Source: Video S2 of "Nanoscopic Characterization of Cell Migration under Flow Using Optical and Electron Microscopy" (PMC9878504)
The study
The authors build a microfluidic assay in which KG1a cells (human acute myelogenous leukemia line, a model for blood stem/progenitor cells) are flowed over a living monolayer of CHO-E cells (Chinese hamster ovary cells expressing human E-selectin), standing in for the vessel lining, and image them by light and electron microscopy.

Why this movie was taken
It is one of three rolling-assay videos: CHO-E alone, CHO-E with 10 mM EDTA (this one), and CHO-K cells lacking E-selectin. EDTA is added to the rolling buffer to inhibit E-selectin–ligand binding. Single-panel time-lapse bright-field view (bluish image, no fluorescent marker), inverted microscope, 20× objective. In the general protocol, KG1a cells are perfused, left to settle for 60 s, then buffer flow is resumed at 0.25–4 dyne/cm²; the shear stress, flow direction and frame interval of this video are not stated. No clock is printed. Scale bar 100 µm.

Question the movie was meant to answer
How do KG1a cells behave on the CHO-E monolayer under flow when EDTA is present?

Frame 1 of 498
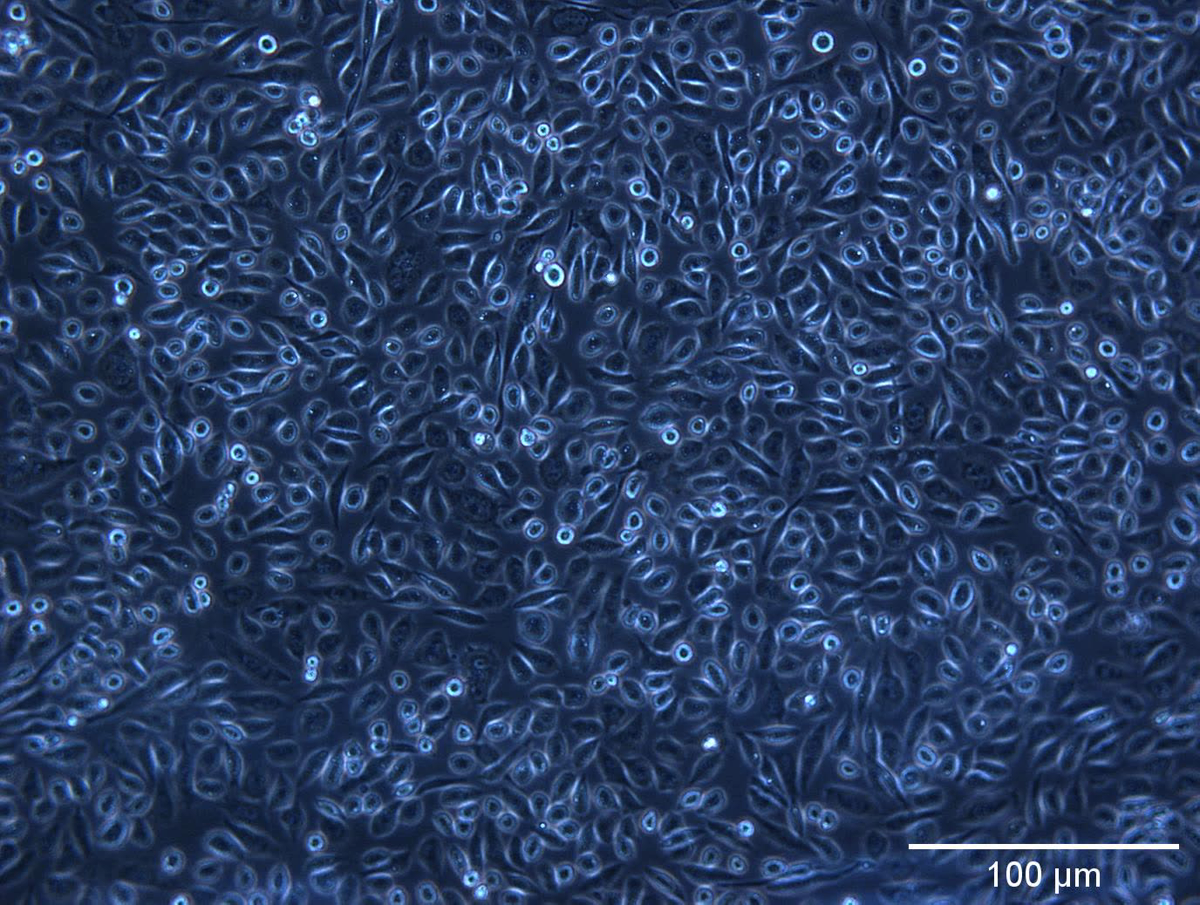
The CHO-E monolayer stands in for an inflamed vessel wall, its cells displaying human E-selectin to KG1a cells carried over them by flow. E-selectin's lectin domain needs bound Ca²⁺ to grip sialyl-Lewis-x-type sugars, which in other work are carried on KG1a glycoproteins such as PSGL-1 and the CD44 form HCELL. These bonds form and break quickly, so under shear a cell normally tethers and then rolls slowly as new bonds at its front replace those failing at its rear. EDTA chelates the Ca²⁺, so settled KG1a cells should have little specific hold and be swept off near the speed of the fluid. Persistent slow rolling would argue for incomplete block or Ca²⁺-independent sticking.

At the start, the CHO-E layer is attached and nearly confluent: spindle-shaped and polygonal cells lie spread and packed, with only small gaps. EDTA can also weaken cadherin and integrin contacts, but no broad detachment is visible. Scattered among them are compact, round, highly refractile cells, some in small clusters. These could be settled KG1a cells or rounded CHO-E cells that are dividing, dying or loosening; without a label, one still frame cannot separate them, nor show whether flow has begun. Their motion will be the test.

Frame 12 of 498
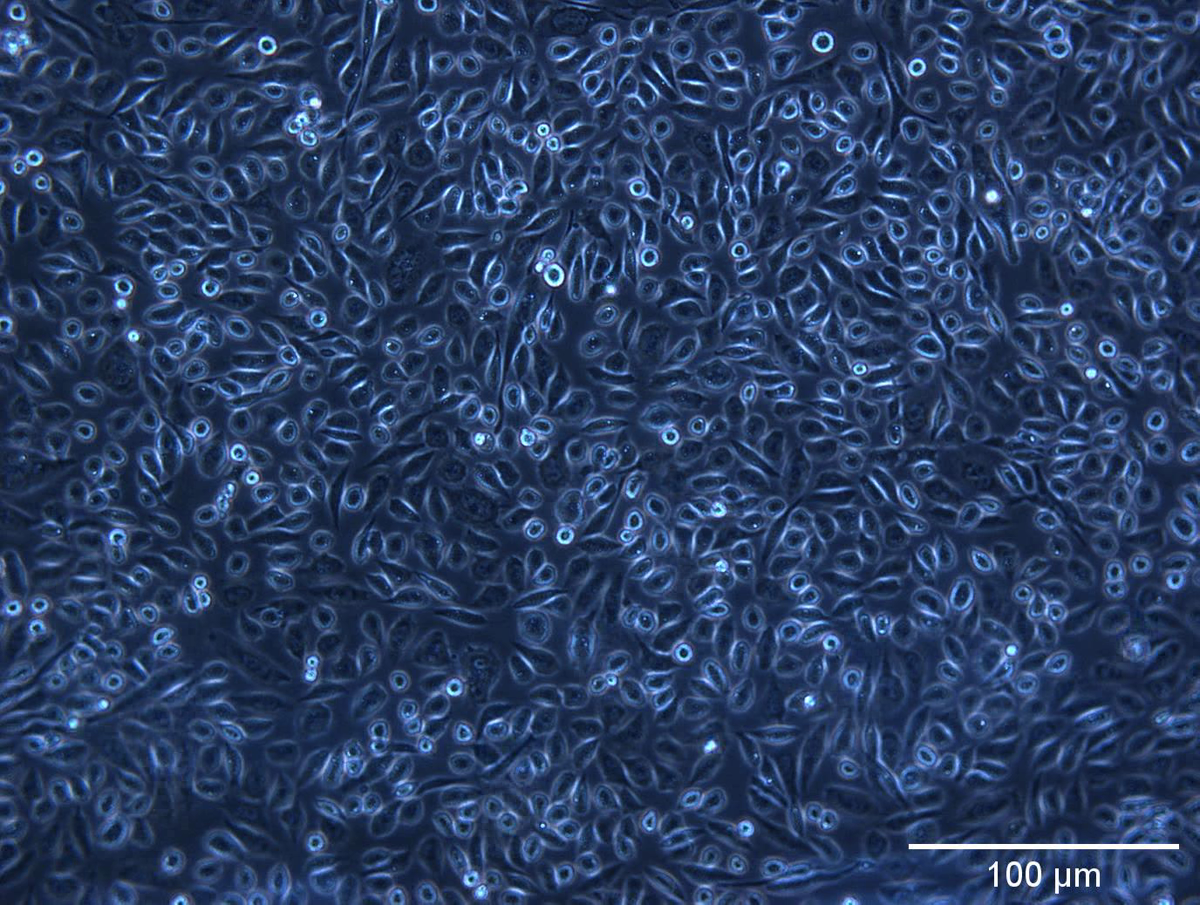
The CHO-E layer holds firm, and most of the round, refractile cells stay where they were, so they are either rounded CHO-E cells still anchored in the monolayer or settled cells not yet challenged by enough shear. Being stationary does not show that E-selectin is holding them.

A weak current already carries whatever is not attached. A small bright body in a gap near the centre shifts about 4 µm, one beside a round cell at the left slides away from it by about 1 µm, and a diffuse body over the lower right drifts 8-9 µm while becoming more compact, so it is probably sinking toward the layer. Above the layer, two dozen or so faint, blurred rings, each about 30 µm across, drift slowly along the same axis. They are probably suspended KG1a cells still well out of focus, too high for any selectin to reach.

The smallest bright bodies look more like cell fragments than whole KG1a cells. No cell is seen rolling across the monolayer or sweeping past, so the EDTA block is still untested.

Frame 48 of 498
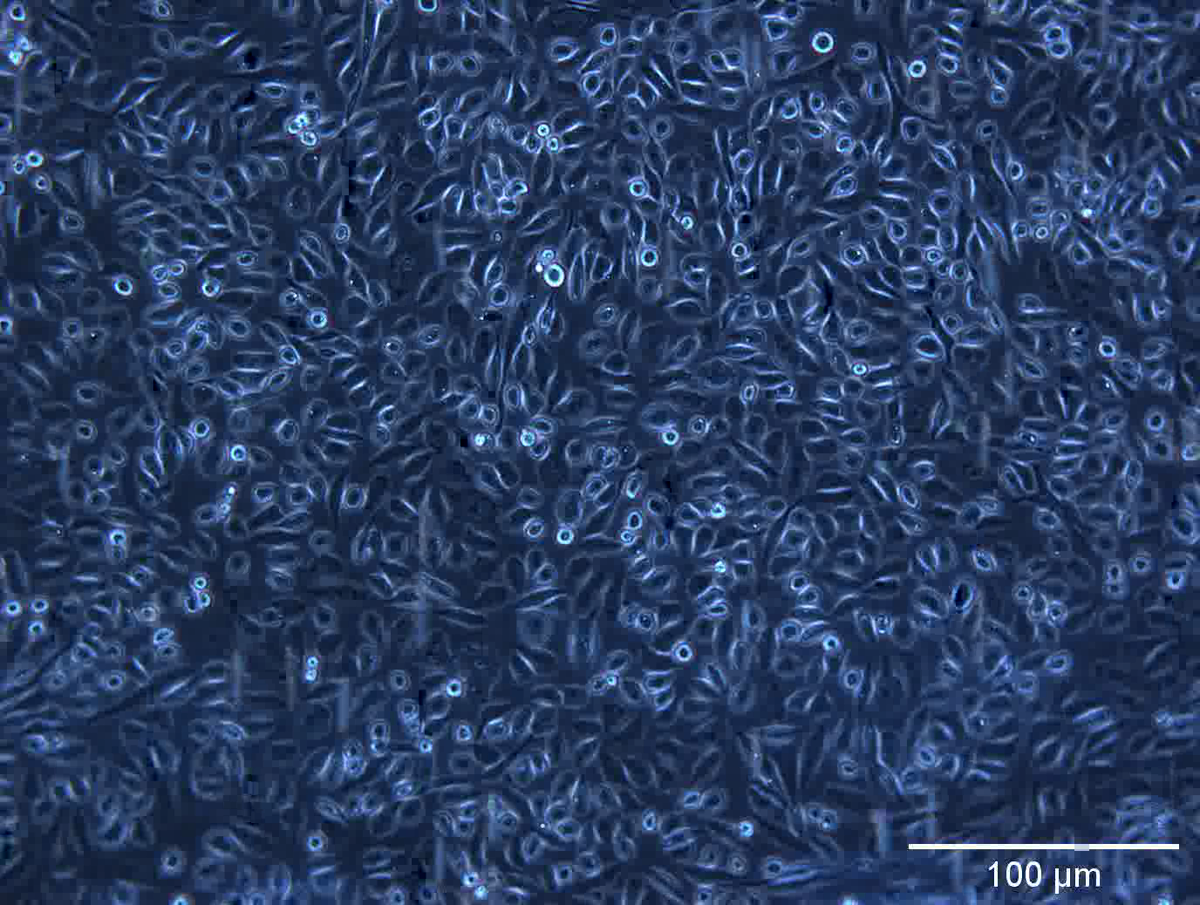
Flow rises sharply, and the loosely resting bodies leave the CHO-E layer together. Until about frame 24 most shift by less than 4 µm. Then sixteen of them, spread over the whole monolayer, set off between frames 24 and 28, all along one axis. Their steps lengthen from about 2-5 µm per frame at first to 10-20 µm by frame 30, and those still in view near frame 36 move tens of micrometres per frame and have become streaks. Because bodies far apart speed up in step, the rising flow probably sets the pace; bonds failing one by one would release them at scattered times. One of them is a ring-like round cell about 7 µm wide, so that look does not prove anchorage, but most ring-like neighbours have not moved and are probably rounded CHO-E cells.

Many more streaks then cross along the same axis, probably suspended KG1a cells smeared within one exposure. None sharpens into a round body advancing in short, steady steps. Bodies already resting on the layer had time and contact in which to bond, yet flow removes them without a pause. This fits EDTA stripping Ca²⁺ from E-selectin, provided that they are KG1a cells rather than debris.

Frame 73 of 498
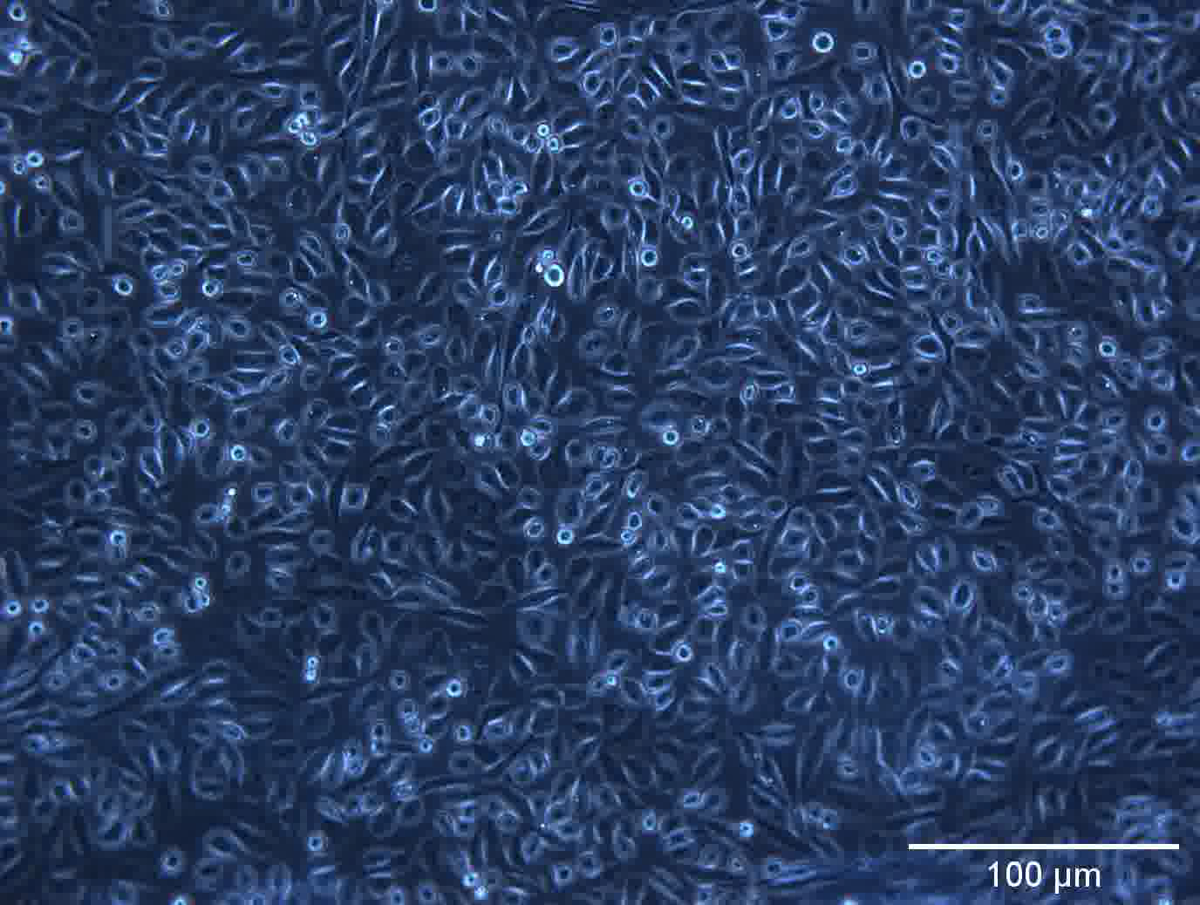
KG1a cells keep streaming over the CHO-E layer, and it captures none. Roughly 45 to 50 streaks enter over this interval, about two per frame early on and fewer later, so the supply is thinning but has not run out. Many reappear on the same line in the next frame, typically 80-90 µm farther on. None shortens into a round body, no new round cell appears on their paths, and none of the stationary round cells creeps along the flow axis as a slow roller would.

The streaks are narrow, about 6 µm across at most, whereas cells drifting well above the layer before the flow rose were blurred to about 30 µm. The streaming cells therefore probably travel near the layer, although bonds need contact closer than this image can show. If E-selectin were gripping its ligands, some should have stayed behind as rollers, so their absence fits Ca²⁺ removal preventing tethering.

The CHO-E cells keep their spread shapes and positions, so the missing rollers cannot be blamed on loss of the monolayer.

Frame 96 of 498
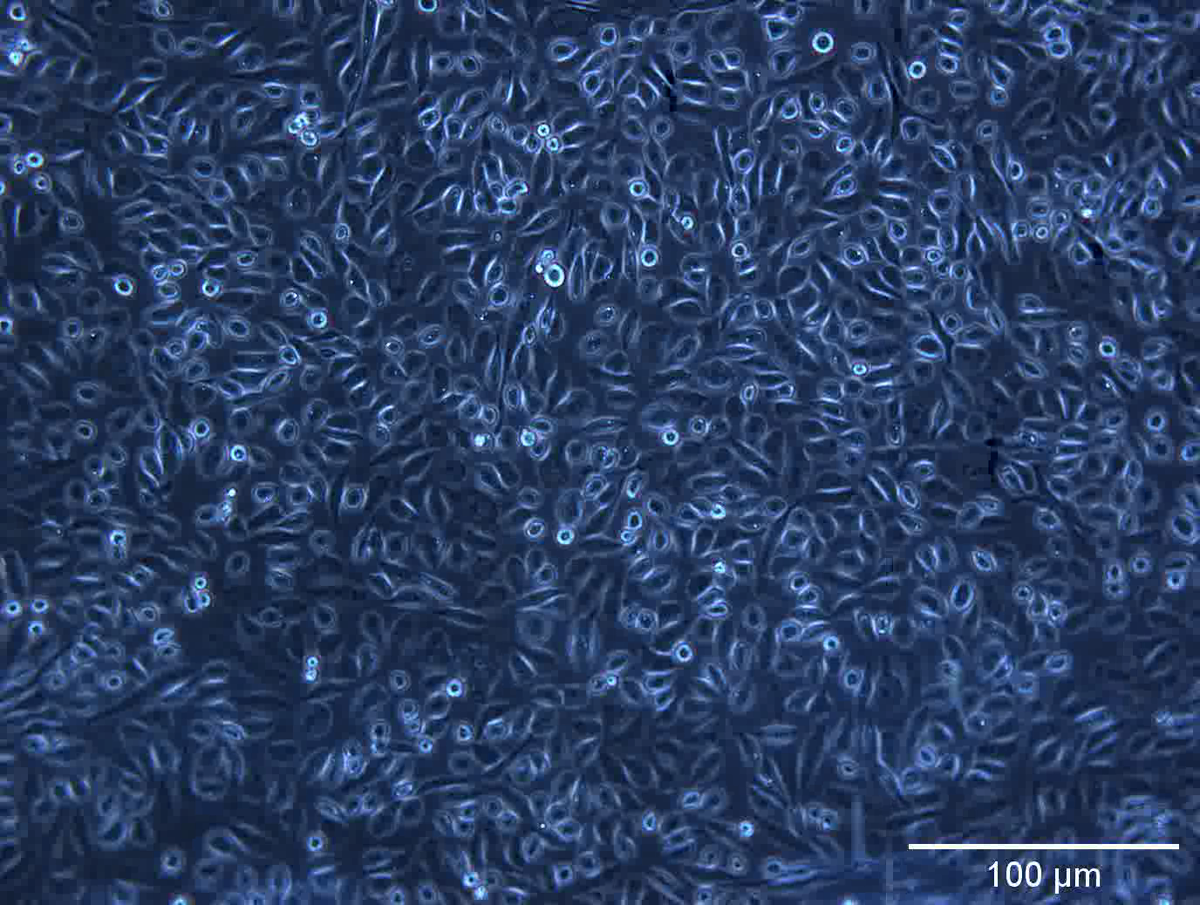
KG1a cells are probably still being carried over the CHO-E layer without being caught. About 28 streaks enter during this interval, a little over one per frame, along the same axis as before. Many can be followed from frame to frame, each advancing typically 80-100 µm and then leaving no round cell on its path. A cell tethered by E-selectin should slow enough to sharpen into a round body and then advance in short steps, but none does. With this many passages, the missing captures add real weight to the case that EDTA prevents tethering, though how close each cell comes to the surface remains unknown.

The stationary round cells and their spread neighbours hold position through these passages, as expected if the round ones are anchored CHO-E cells. A few small dark marks appear over the layer and then stay put; they are probably compression residue from passing objects, so I would not count them as captured cells.

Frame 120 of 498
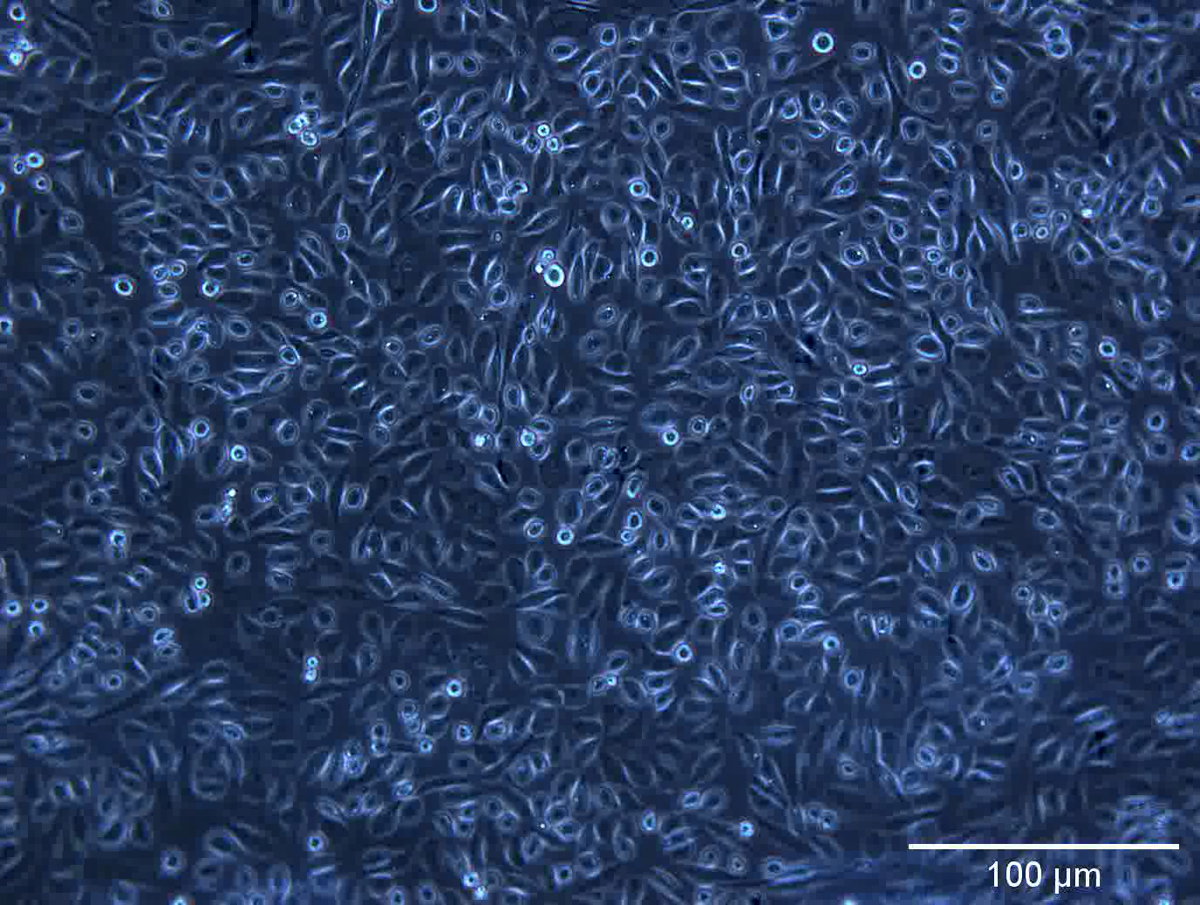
The CHO-E layer still captures none of the KG1a cells that are probably passing over it, although they are not few. About 28 narrow streaks enter across the whole width of the monolayer, as often as in the last interval, before a short pause in the final three frames. Many cross much of the layer in three or four frames, typically advancing 80-100 µm each time. A cell held even briefly by E-selectin should linger over the same CHO-E neighbours for several frames, and none does, so these passages again fit Ca²⁺ removal leaving the lectin domain unable to tether.

The small dark marks I noted earlier as staying put have since gone, and similar ones now lie elsewhere on the paths of passing cells. This turnover confirms that they were not firmly captured cells, and fits residue from passing objects.

The round cells and their spread neighbours remain in place, so continued flow and EDTA have not visibly weakened the monolayer's own adhesion.

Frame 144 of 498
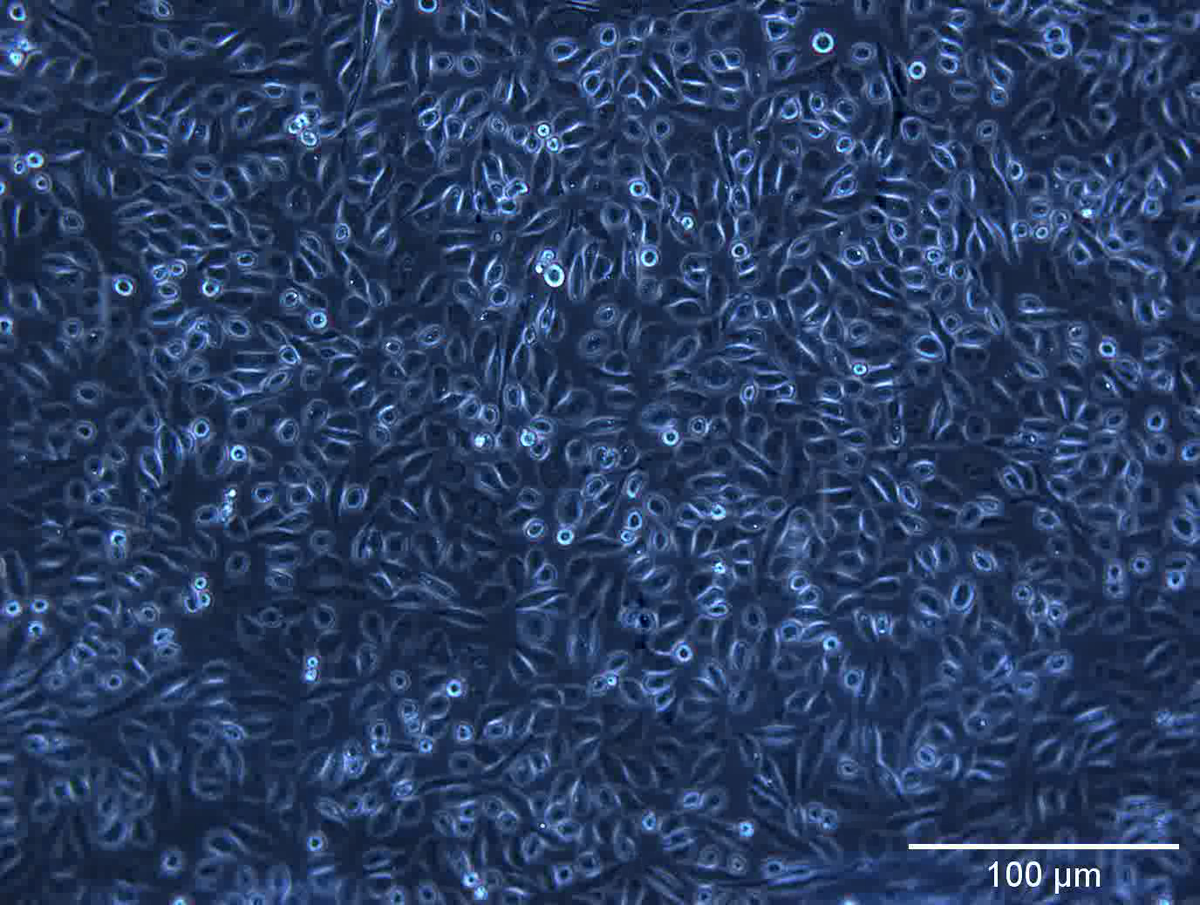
KG1a cells probably keep being delivered to the CHO-E layer and keep passing without a catch. About 22 narrow streaks enter at widely separated places, slightly fewer than in the last interval, all along one axis. Each is smeared over about 20-30 µm, a few diameters of the round cells, within a single exposure. Most then reappear on the same line roughly 70-100 µm downstream in the next frame, still as a smear, which a cell slowed by E-selectin bonds would not do. The marks that stay behind at earlier positions fade in place and are compression residue.

Several streaks pass close to bright round cells of the layer, and those cells neither shift nor gain a neighbour. They are therefore probably anchored, and the passing cells made no lasting contact there, though they may have travelled just above them. The repeated misses fit Ca²⁺-stripped E-selectin. Without the frame interval the steps give no true speed. The monolayer itself is unchanged.

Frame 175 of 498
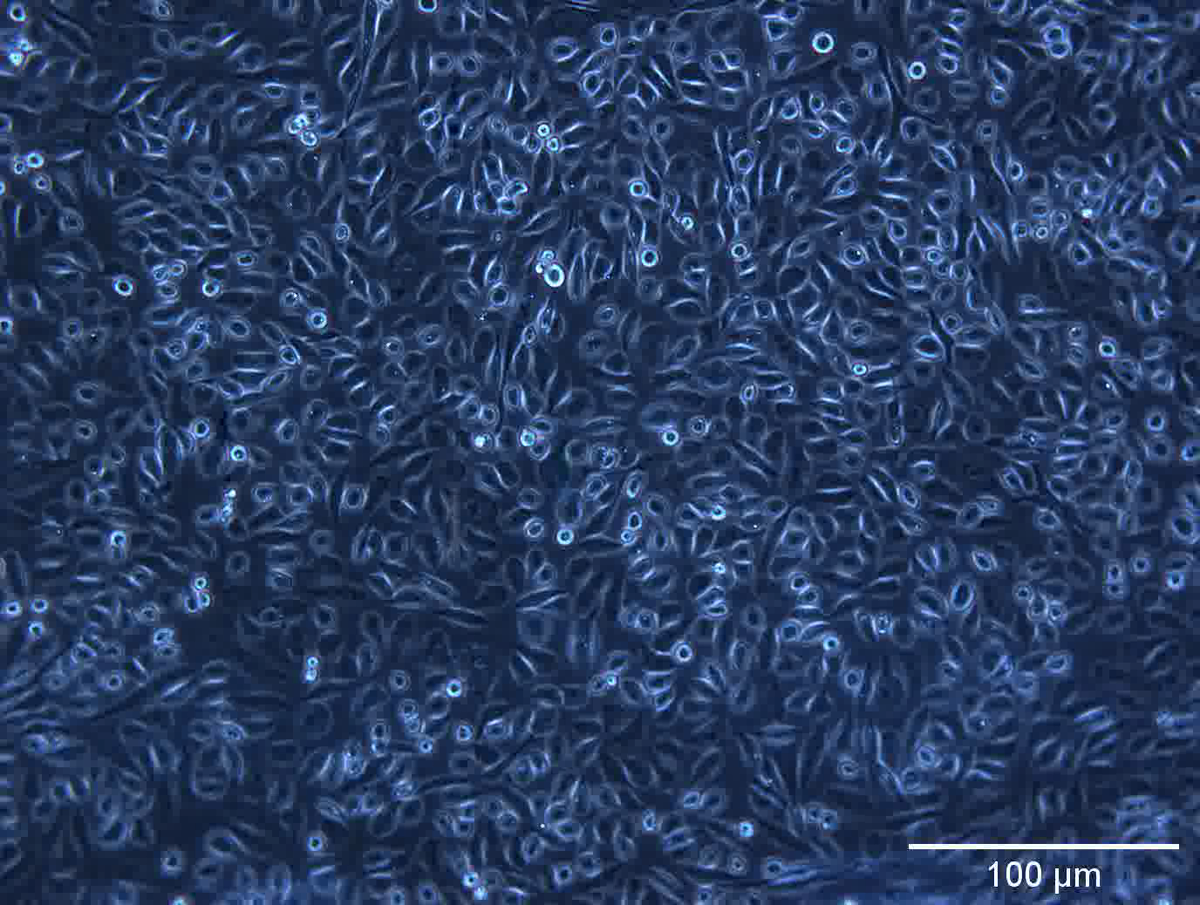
The CHO-E layer still catches nothing, while suspended cells, probably KG1a, reach it less and less often. About 16 cross during this interval, against 22 in the last, and most of them come in the first half. The later ones can be followed singly. One streak about 30 µm long passes just beside an anchored round cell near the centre and lies about 110 µm farther along the same line one frame later, so it was not held by its neighbour. Another has just appeared to its left, and its fate is open.

In other work, KG1a cells need Ca²⁺ to bind E-selectin and then roll slowly on it (PMC8280113), and slowing of that kind would turn a smear into a distinct round body. No such slowed cell appears, which fits Ca²⁺-depleted E-selectin. A dark mark beside a round cell below the centre has also vanished, so it was not a firmly held cell. The monolayer stays attached.

